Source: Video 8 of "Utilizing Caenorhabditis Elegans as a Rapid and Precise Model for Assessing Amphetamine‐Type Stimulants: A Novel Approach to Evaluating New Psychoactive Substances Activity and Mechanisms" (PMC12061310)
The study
The authors expose C. elegans to amphetamine-type stimulants and related compounds, in liquid or on agar, and score the worms' movement in wild type and in neurotransmitter-pathway mutants.

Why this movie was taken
It is one of a set filming worms during acute exposure to one drug. The supplement's legend says day-1 adults were moved to an NGM agar plate containing 10 mM MDMA and recorded continuously for 10 min, shown at 30x speed. The identity is not certain: the main text cites Video 8 for MDA, and the file number does not match the video number. The frames carry no label, and whether the round field is agar or a liquid drop cannot be confirmed from them. Strain is not stated for this movie (probably wild-type N2). Single transmitted-light view, no fluorescent marker; the blue-green tint reports nothing. The methods use about 10 worms per crawling trial. No scale bar or clock.

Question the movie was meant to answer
How do the worms' posture and movement behave over about 10 min with the drug?

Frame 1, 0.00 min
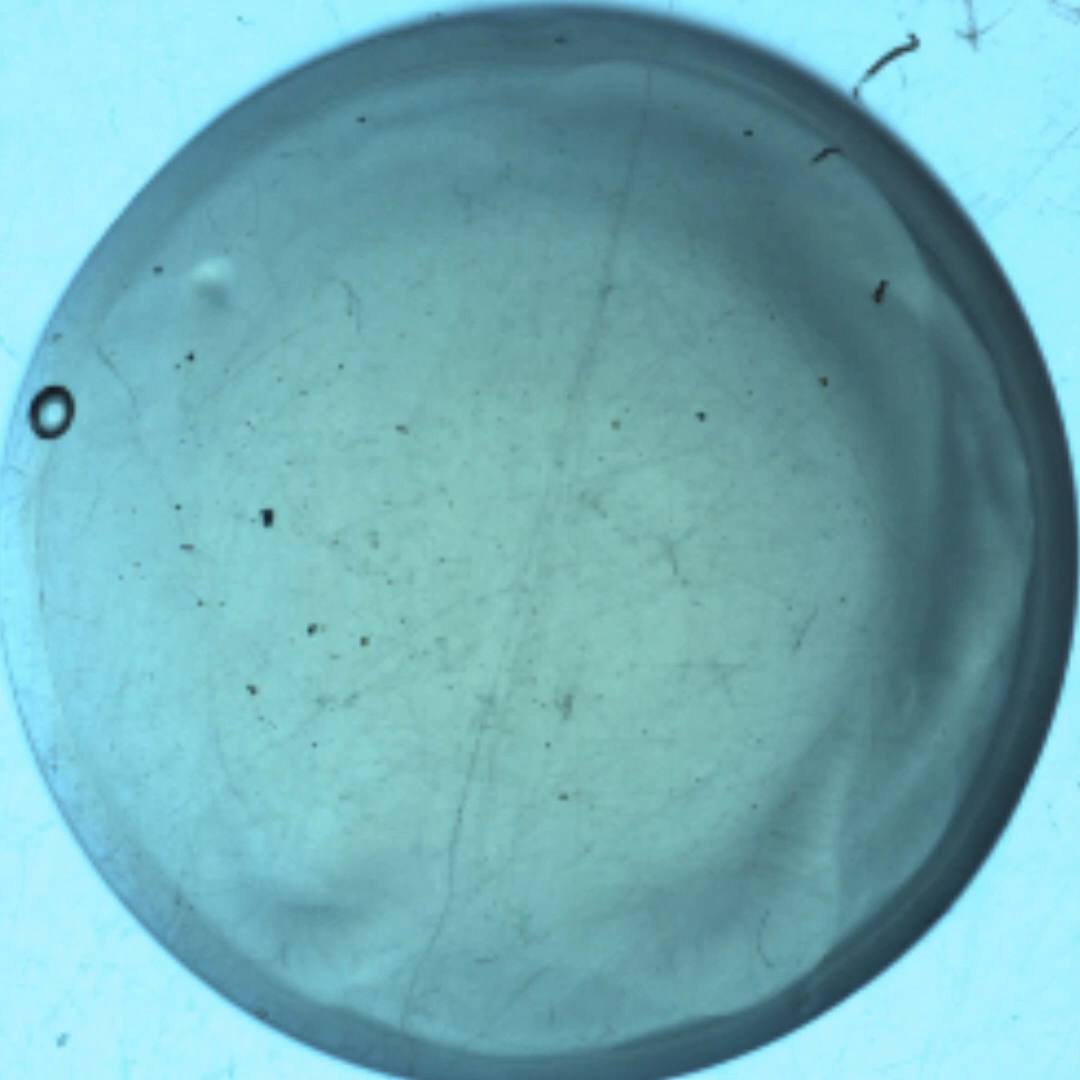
The assay field does not yet hold a recognisable worm, so no animal's exposure has visibly begun. The system to come is a small group of day-1 adult *C. elegans*, each a roughly millimetre-long animal that moves by bending its body dorsally and ventrally. From other work, cholinergic motor neurons contract the body-wall muscle on one side while GABAergic neurons relax the opposite side, and proprioceptive feedback helps carry the bend along the body. Monoamines tune this circuit: raised dopamine slows crawling, as in *dat-1* transporter mutants [PMC6513266], and serotonin also slows or can immobilize worms at high dose. Amphetamine-type drugs in general push monoamine transporters toward release, so raised extrasynaptic dopamine or serotonin could disturb speed, bending and posture. The drug, MDMA by the legend but possibly MDA, must first enter through the mouth or the poorly permeable cuticle, so any effect may build over minutes.

A few faint, curved, thread-like marks lie near the margins, but they are thinner and fainter than an adult body and look like scratches or fibres, and the dark specks are too compact to be extended adults. Posture and movement can be judged only once animals are added, and the empty field gives no drug-free behaviour to compare with.

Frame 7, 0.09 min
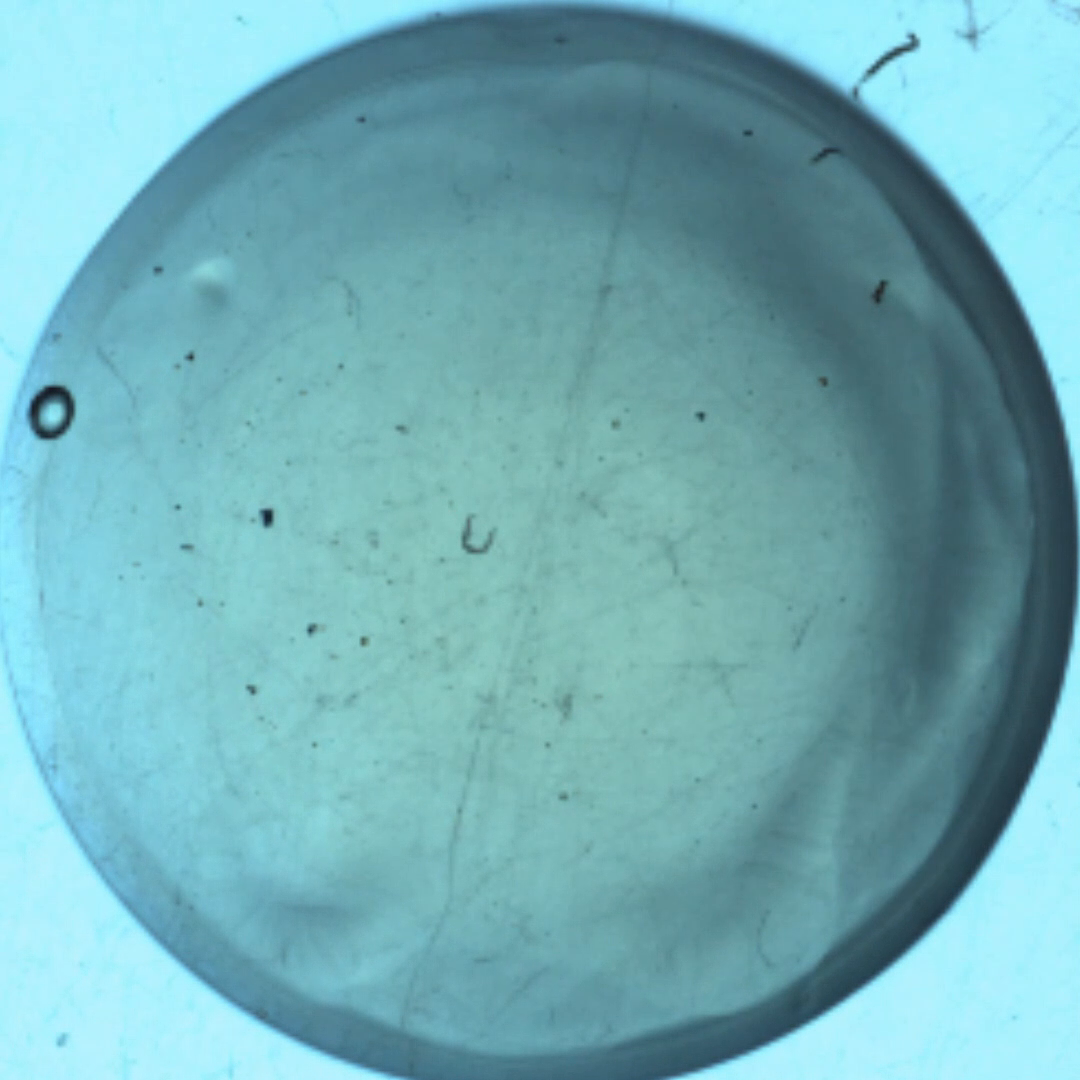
A single adult worm has just been put into the field, so its exposure starts here. A hair-tipped pick comes in and withdraws, leaving the worm near the centre, bent into a deep U, by about 0.06 min.

Between release and now, the worm shifts slightly and its U becomes narrower, with arms of unequal length. Body-wall muscle contracting along one side probably holds this bend, but so few views cannot separate active bending from passive settling. Such a deep single bend suits a swimming stroke in liquid, or a turn or withdrawal after handling. In other work, touch neurons such as ALM, AVM and PLM trigger escape within seconds. Drug uptake has barely begun, so handling explains this posture better than monoamine release.

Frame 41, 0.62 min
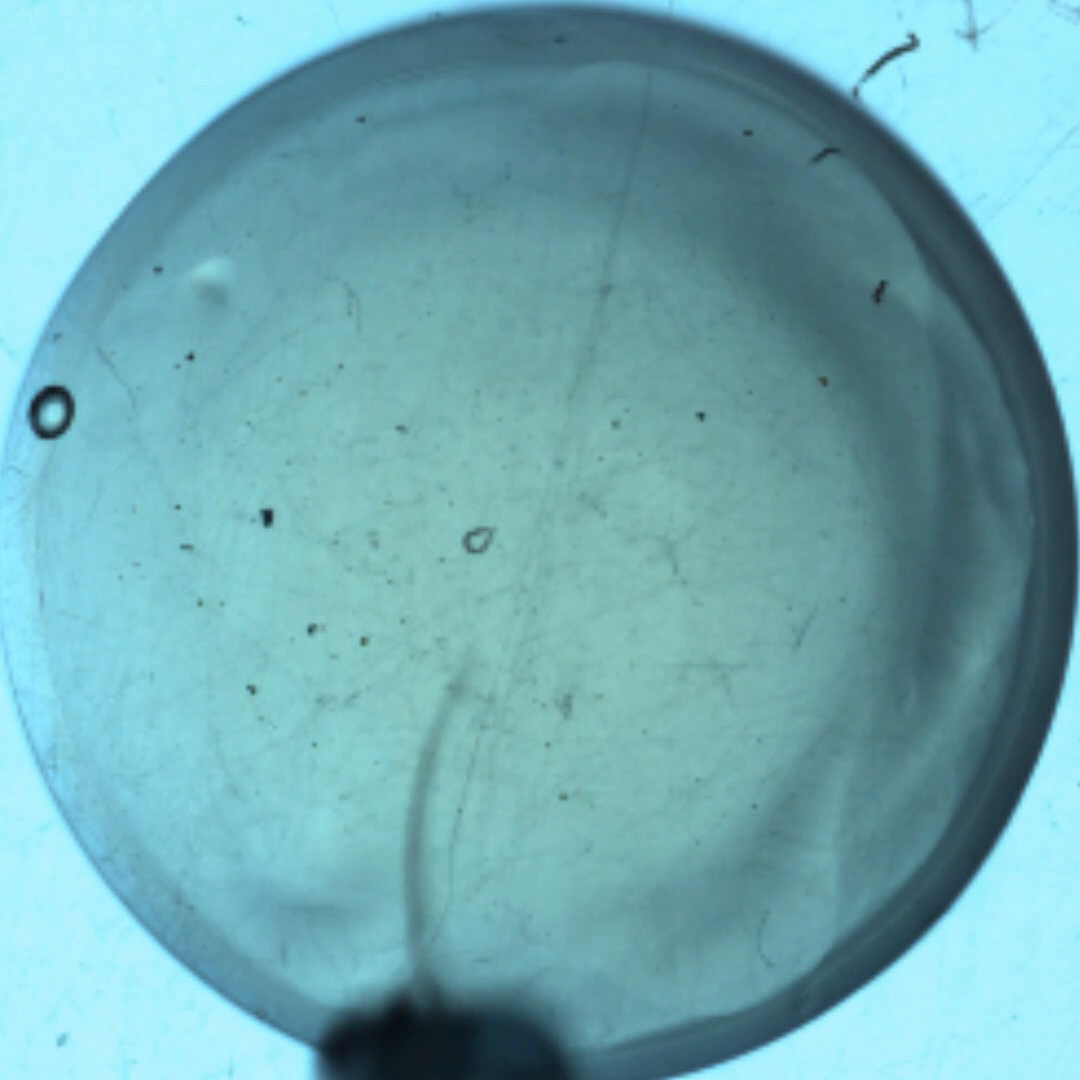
The worm has curled from an open U into a nearly closed ring and held it, with no net travel. Most of the closure happens within about six seconds; over the next 25 seconds or so the ring tightens only a little and becomes more oval, with one end projecting. Body-wall muscle on one side is probably staying contracted while the opposite side fails to drive the counter-bend.

This persistence weakens the earlier swimming-stroke and brief-withdrawal explanations. In untreated worms, the deep bend of an omega turn usually lasts only seconds. In that turn, tyramine acting through SER-2 helps ventral muscle hypercontract by reducing GABA release onto it. A rapid drug effect on monoamine signalling could similarly unbalance the two sides, but that is a guess: handling, or surface tension in a thin liquid film, could also keep one worm curled. Whether the bend is ventral cannot be resolved. The pick has returned but has not visibly touched the worm, so it did not cause the curling.

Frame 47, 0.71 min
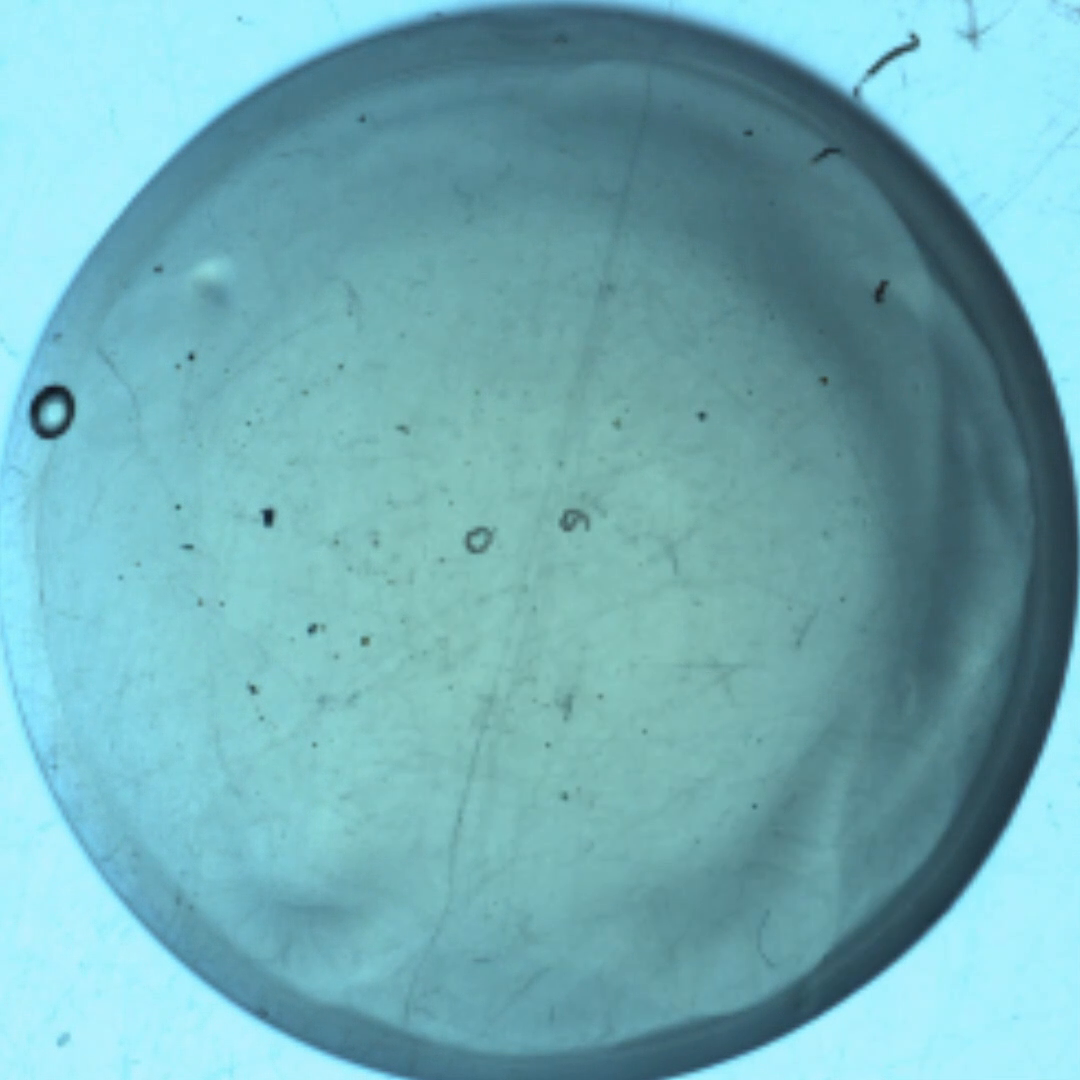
A second adult has been added beside the first, and it is already tightly bent within about two seconds of release: part of its body forms a small loop, while the rest extends as an open arc. The worm rides in on the hair as a compact, curled shape, so much of this bending probably predates contact with the field. Drug uptake could hardly explain it. Mechanosensory withdrawal during picking, or liquid on the hair holding the soft body folded, is more likely.

The first worm keeps its closed ring and its place, with no visible uncurling as the hair works nearby. Its body-wall muscle probably still holds the bend, although passive restraint by a liquid film remains possible. Since transfer alone may curl a worm, the drug explanation for the first worm's ring becomes less compelling. The second worm began exposure roughly half a minute later, so whether it straightens or closes its loop will help separate brief handling effects from a sustained failure to counter-bend.

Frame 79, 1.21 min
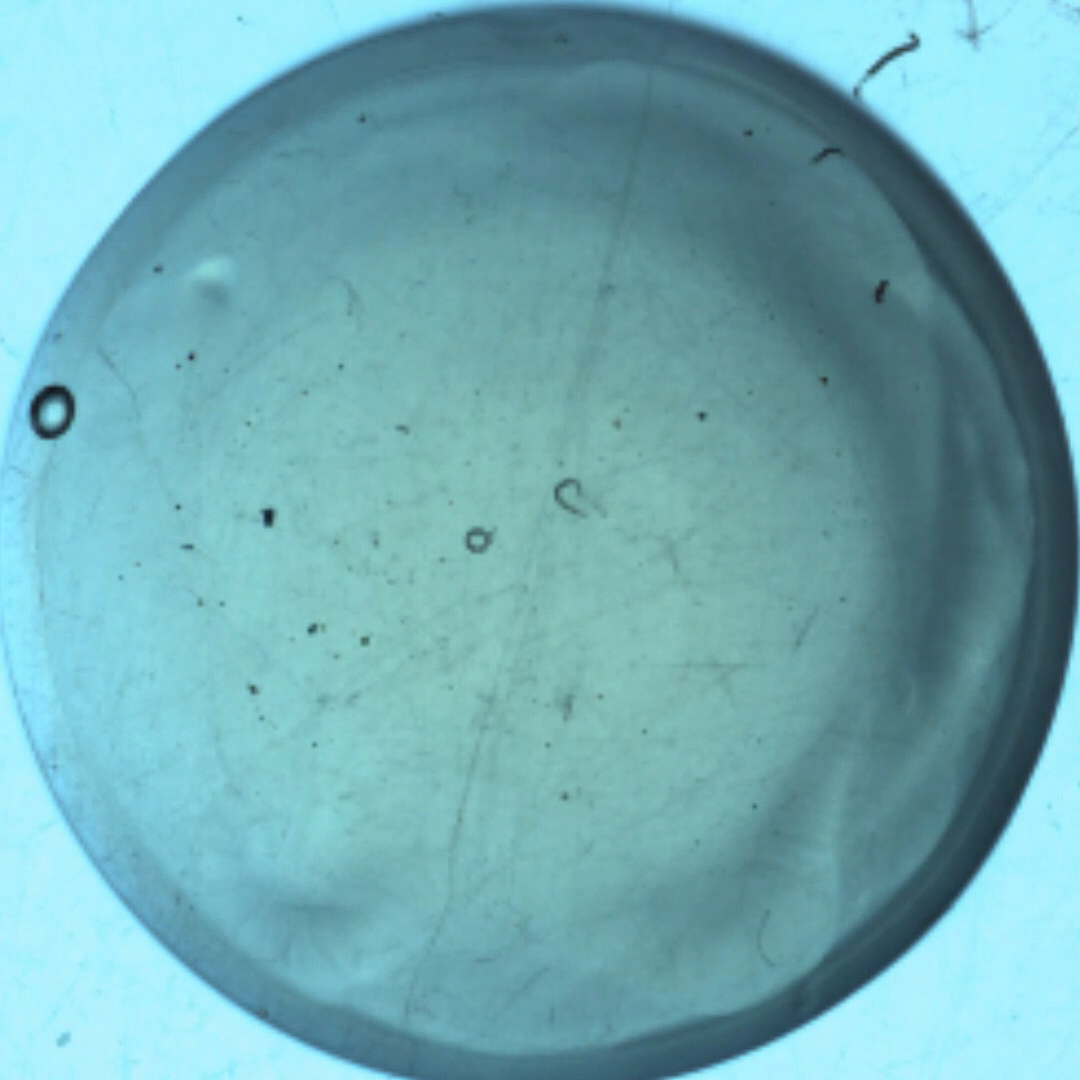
The second worm first unfolds and bends both ways, then slows into a held bend. Within about two seconds its small loop opens, and by about 0.77 min it lies in an S with opposing bends before arching the other way by 0.80. Over the next ten seconds it shifts and turns by less than a body length. The tight loop at release was therefore brief, consistent with handling, and muscle on both sides can probably still reshape the body, although elastic recoil or liquid flow could contribute.

From about 1.04 min it stays almost still as a hook, closing only slightly. The alternation seen just after release has stopped, so one side may again be holding tone without the opposite side taking over; sparse views could miss quick strokes.

The first worm stays in place and draws its ring slightly tighter, now far longer than a usual omega turn. Two worms passing toward a held bend makes an early drug effect on motor circuits more plausible, but shared handling and the medium remain alternatives.

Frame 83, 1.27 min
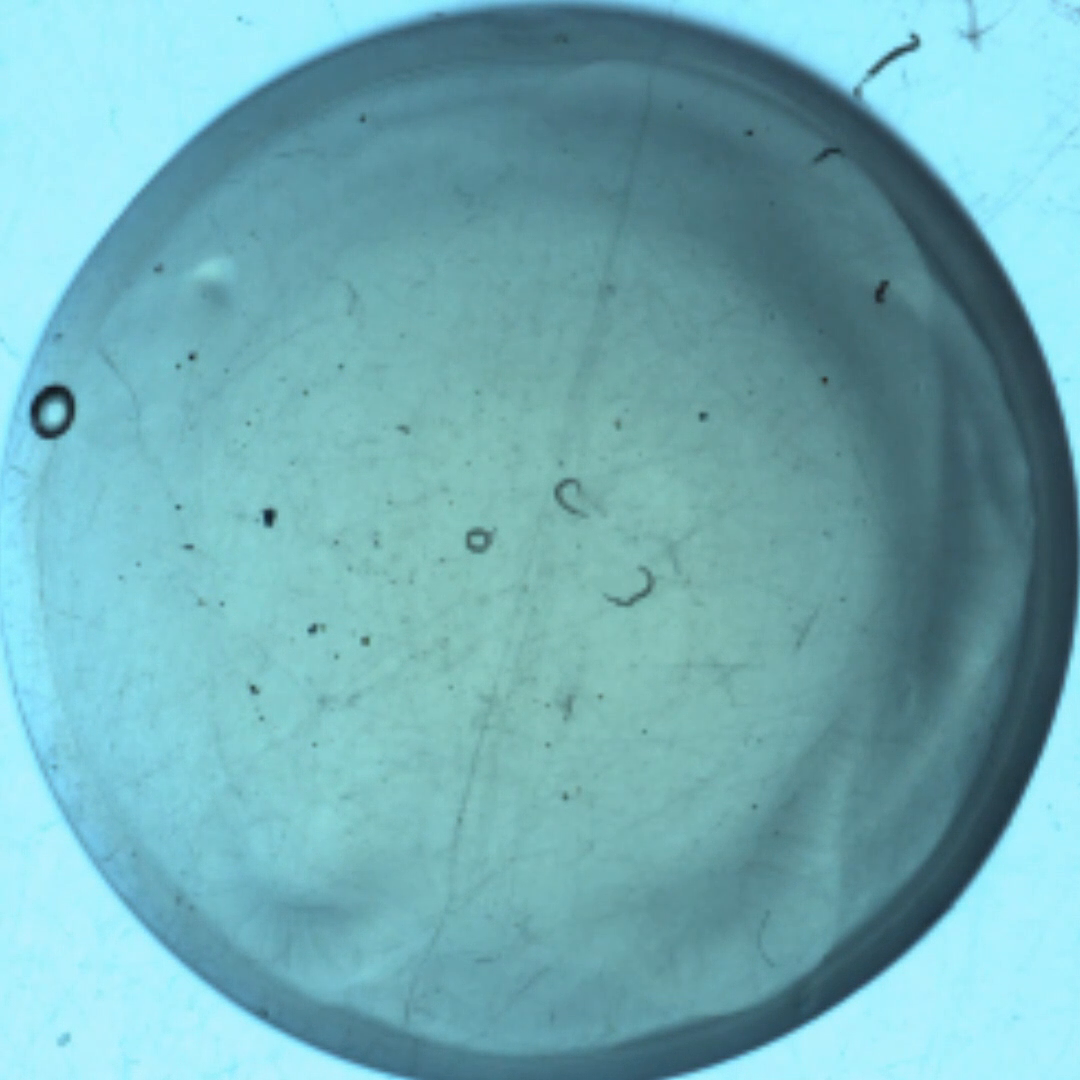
A third adult has just joined the group, and it repeats the second worm's first response: it rides in tightly coiled around the hair tip, then opens within about three seconds into a broad arc with its two ends well apart. That supports the idea that picking, or liquid clinging to the hair, causes the coil at transfer. The body can still unbend on first contact with the medium, by muscle activity, elastic recoil or both.

The two earlier worms hold their ring and hook without visible change while the hair works nearby, so neither shows a fresh escape response, although this interval is short.

The three postures now follow the order of arrival: the first worm is a closed ring, the second a hook, the newest the most open. This would fit curling that builds with exposure, perhaps as monoamine signalling shifts motor-neuron balance, but three worms without a drug-free control cannot exclude gradual settling in the medium. Whether the third also closes is the next test.

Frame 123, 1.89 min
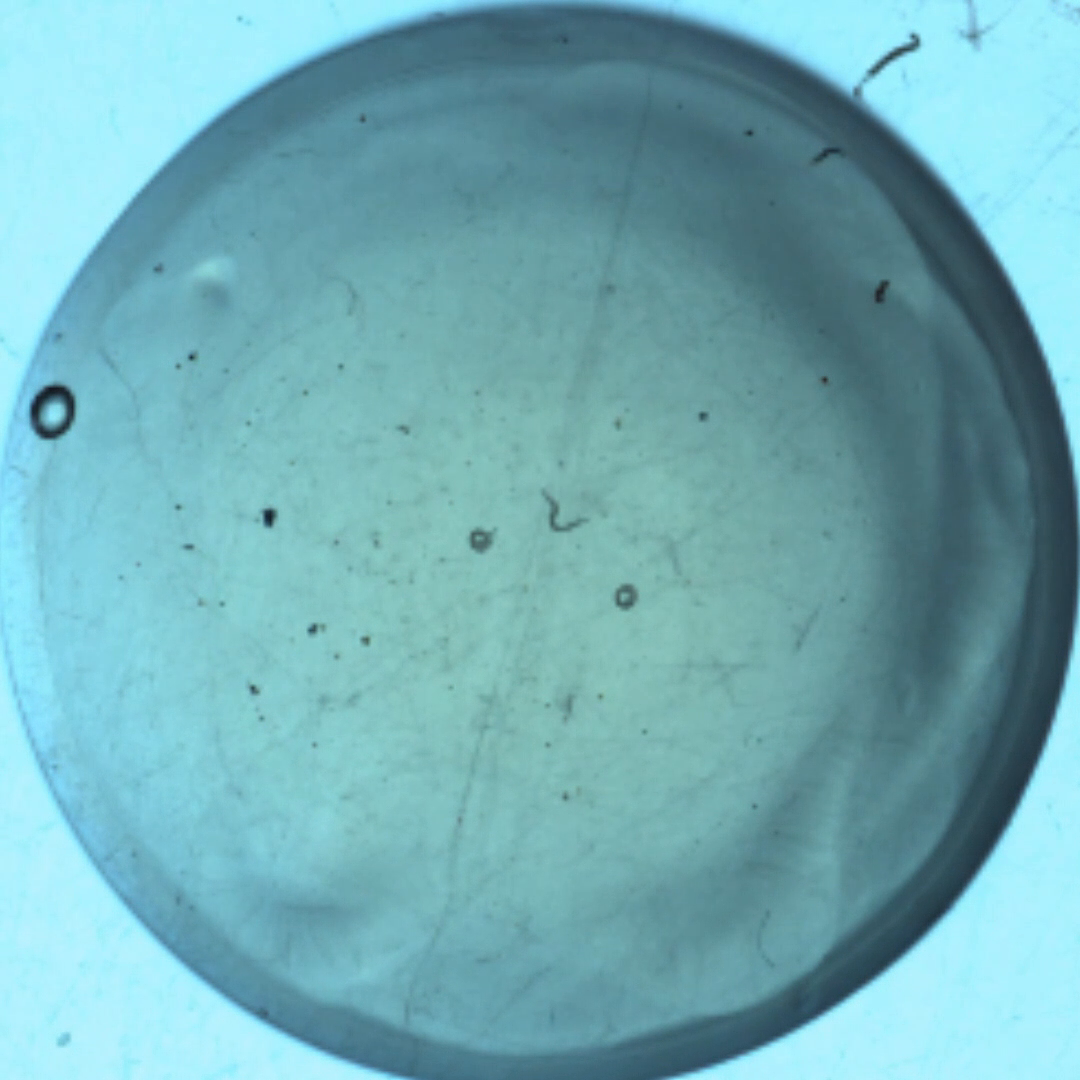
The third worm now closes as the first did, while the second goes the opposite way and starts to crawl in a tight circle. The newcomer's arc deepens to a U within about ten seconds and becomes a compact ring by about 20, then holds it in place. Gradual closure after opening on release is hard to blame on the pick, and suggests one side's body-wall muscle gains tone without an effective counter-bend.

The second worm leaves its hook from about 1.47 min and travels once round a circle about half a body length wide in roughly 25 seconds, the same side facing inward in nearly every view. Its flat U, sharp angle and S-like shapes are stages of this turn, with shallow counter-bends riding on a one-sided bias. Bending waves therefore probably still propel it, but they steer it round. In other work, killing only the GABAergic neurons of one side makes worms circle while still propagating a wave [PMC3614513].

Curling does not simply follow order of arrival, since the longer-exposed second worm is now more open than the third. Unequal drug uptake, handling or an intermittent state could explain this. The first worm stays tightly ringed.

